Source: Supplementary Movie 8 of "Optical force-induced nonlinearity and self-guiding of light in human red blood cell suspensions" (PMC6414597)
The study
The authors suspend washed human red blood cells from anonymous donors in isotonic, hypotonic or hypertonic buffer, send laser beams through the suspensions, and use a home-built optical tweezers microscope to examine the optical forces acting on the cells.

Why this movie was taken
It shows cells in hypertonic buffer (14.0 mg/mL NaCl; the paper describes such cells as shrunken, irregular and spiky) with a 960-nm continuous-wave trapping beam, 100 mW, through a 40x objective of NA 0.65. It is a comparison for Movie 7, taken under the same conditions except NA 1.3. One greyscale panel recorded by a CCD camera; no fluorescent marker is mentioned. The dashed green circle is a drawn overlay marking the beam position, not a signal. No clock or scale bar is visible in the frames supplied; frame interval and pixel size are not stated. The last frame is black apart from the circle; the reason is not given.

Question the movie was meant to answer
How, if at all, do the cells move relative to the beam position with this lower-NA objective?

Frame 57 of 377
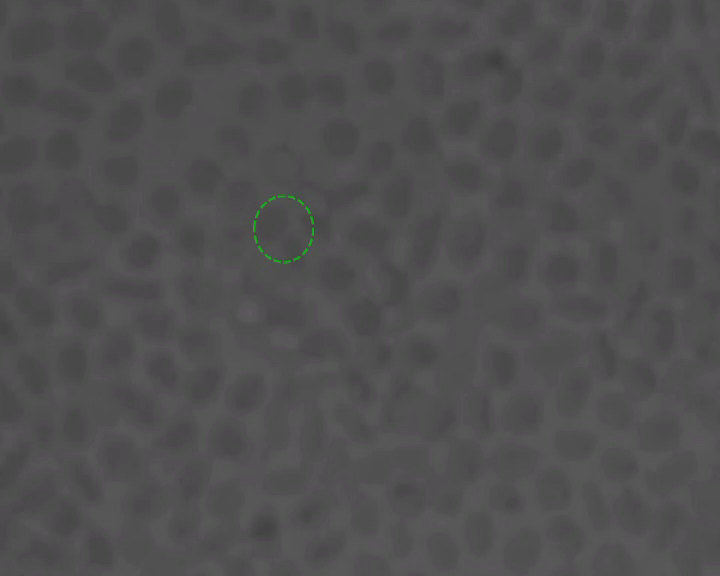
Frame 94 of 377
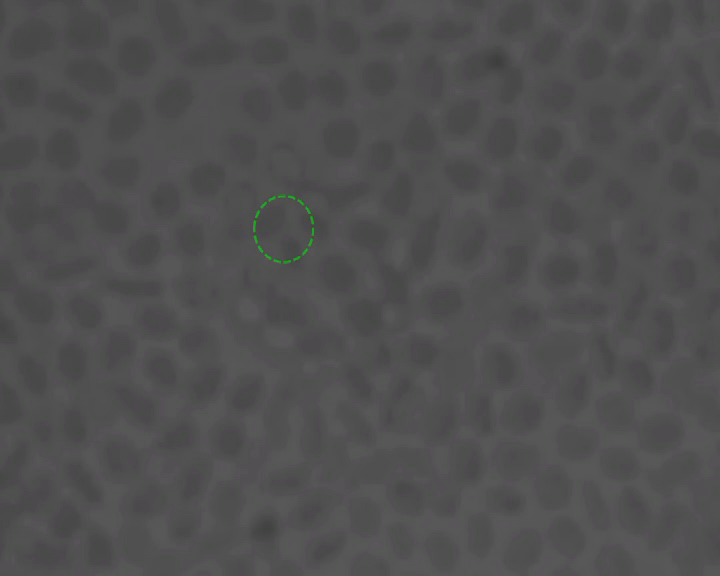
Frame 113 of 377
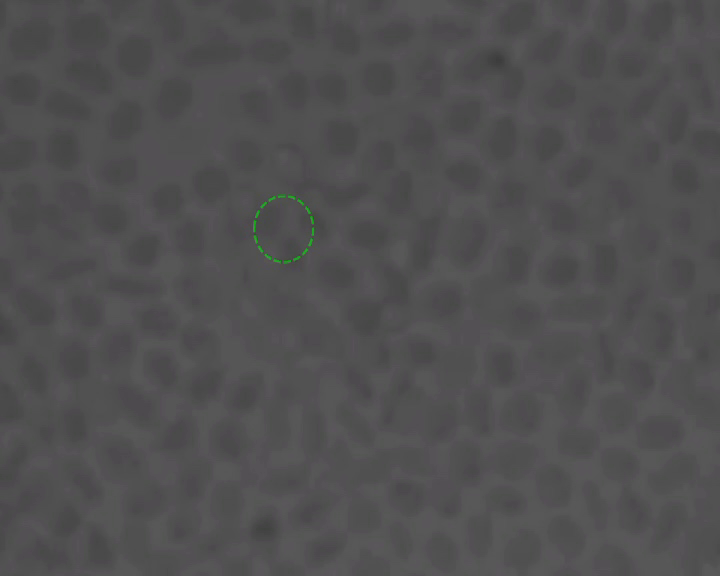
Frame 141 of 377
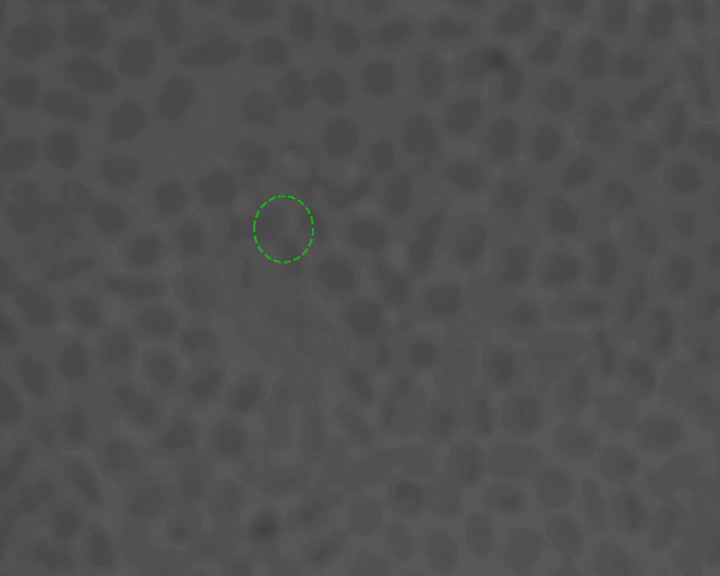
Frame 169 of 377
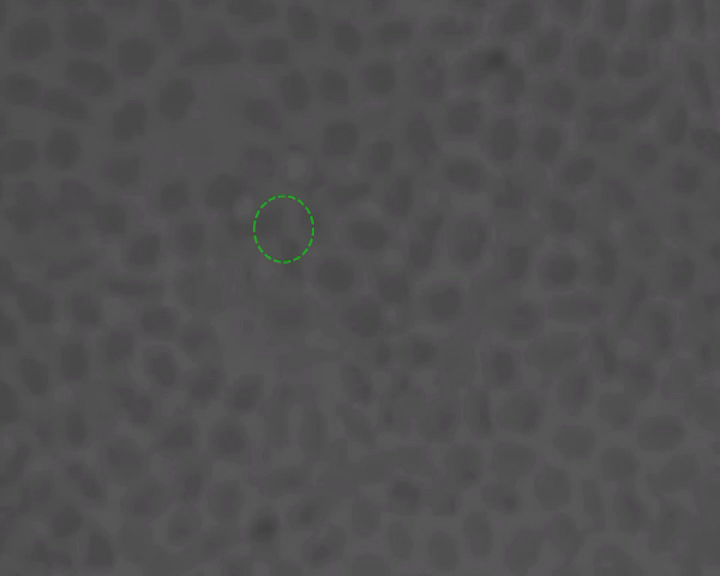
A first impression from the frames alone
Response is strongly one-sided: equally close cells across the beam neither move nor fade. Seen: cells on one flank creep inward and fade, while dark cells across the beam, about one and a half to two cell widths from the axis, stay sharp and in place to the end. A narrow, probably edge-on cell there also keeps its place. A round beam centred on the marker should act on both sides. Inference: the real light field may be offset or tilted relative to the drawn circle, the sides may differ in adhesion or cell height, or a one-sided thermal current may run. The unaffected cells also limit any claim that proximity alone causes fading.

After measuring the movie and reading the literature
Beam draws red cells mainly from one side
In one movie of shrunken red blood cells around a laser beam, 7 of 14 tracked cells on the upper left slid toward the beam by up to about two cell widths while 0 of 14 on the right did, and the movie does not show why.

The observation holds in one field with one beam position; its cause is not shown. In Movie 8 shrunken red cells lie in a dense layer around the marked beam. Within 60-180 pixels of the circle, 7 of 14 cells on the upper left moved inward by 11 to 65 pixels, a third to two cell widths, and 0 of 14 on the right moved more than 5. The counts are the same at thresholds of 5, 7 and 10 pixels, and 4/10 against 0/13 when only tracks lasting to the end are used. Cells at matched distance agree: left movers at 93-123 pixels moved 28-65, right cells at 72-123 at most 2.4. Drift was at most 0.2 pixel and dummy centres were quiet. The sectors were chosen after looking.

Three limits on the first reader's wording. Half the upper-left cells also stayed. Three movers faded, while five stayed dark. The region below the beam also cleared, so the silent part is the right, not a half-plane.

No beam-off period, beam image, moved beam or coated floor is available, so the needed causal tests cannot be run. I tested what the pixels allow. A beam sitting left of its circle is not supported: the movers' paths converge at or to the right of the centre. Sticking is not supported: right-hand cells jitter like distant ones. Local room to move has mixed support: the 8 movers had more open area around them than the 30 non-movers (0.72 against 0.65, p=0.007), but the graded correlation, the space directly ahead and neighbour spacing show no difference, and an open upper-right sector was silent. An inner-to-outer release is not supported either: onset and distance correlate at rho 0.31, p=0.46.

Of five other movies, I tracked cells in one, Movie 10, which has the 40x scale but a green beam. Both sides respond there, 8/22 upper left and 4/21 right, yet the strongest sector, 6/10 at 135-180 degrees, lies in the same direction. This keeps a tilted or uneven light field from the 40x path alive. Change maps in Movies 5 and 7 are all round, Movie 6 is uneven elsewhere and Movie 9 cannot be scored.

The source paper describes attraction to the beam centre, with arrows from three sides in Figure 3, and I found no mention of a silent side in the text, Figure 3, or the supplement text and Figure S1. What is new is only this unreported count. I rate uneven cell freedom likeliest at 45%, an uneven beam at 25%, and a flow at 15%. It is a real but probably ordinary irregularity: nearness to the beam alone did not predict response in this field.

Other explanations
Tilted, aberrated or non-round light field of the 40x path, about 25%: FOR, Movie 10 leans the same way (8/22 vs 4/21, strongest at 135-180 deg); AGAINST, Movie 10 also draws cells from 0-90 deg (4/13) and differs in wavelength. Beam displaced toward the active side, about 8%: mover headings converge at (331,204), jackknife x 311-374, at or right of the circle centre (284,228); few, jostling cells make this uncertain. One-sided thermal or other flow, about 15%: reach of ~170-190 px (about 31-35 um if a 35-px cell is 6.4 um; scale inferred) is long for a focused gradient force; but onsets are scattered (frames 75-280) with still neighbours. Chance patchiness of a single field, about 6%. Drift or compression artefact, about 1%.

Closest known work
Nearest opened: PMC6414597 (the source): same movie and attraction to the beam; the one-sidedness is not mentioned. That unreported count in one field is all that is left as new. PMC9391334 (opened, passages): red cells drawn to beam centre and pushed forward; no comparison of sides seen. PMC7998599 (opened, passages): settled red cells attracted into an infrared trap; single cells. PMC10368044 (opened, passages): modelling of trapped red cells; no crowd. PMC5113121 (opened, passages): thermal convection with radial inflow gathers particles and cells at a heater; other heat source. PMC7582954 (not opened, abstract opening): algae stuck to glass must detach before trapping; a lead for adhesion. PMC8813924 (not opened): thermo-osmotic flow at gold.

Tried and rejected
Drift, duplicates and display ramp do not explain it; dummy centres are quiet. Offset toward the active side: not supported by path convergence. Sticking: jitter shows no difference (includes localisation error). My earlier inner-to-outer order of departure: withdrawn, rho 0.31, p=0.46. My earlier statement that no other movie shares the direction rested on change maps that mix blur and motion; tracking Movie 10 shows a partial lean the same way. Side note: cell sizes suggest the NA order in the caption of Movies 9-10 is reversed (inferred).

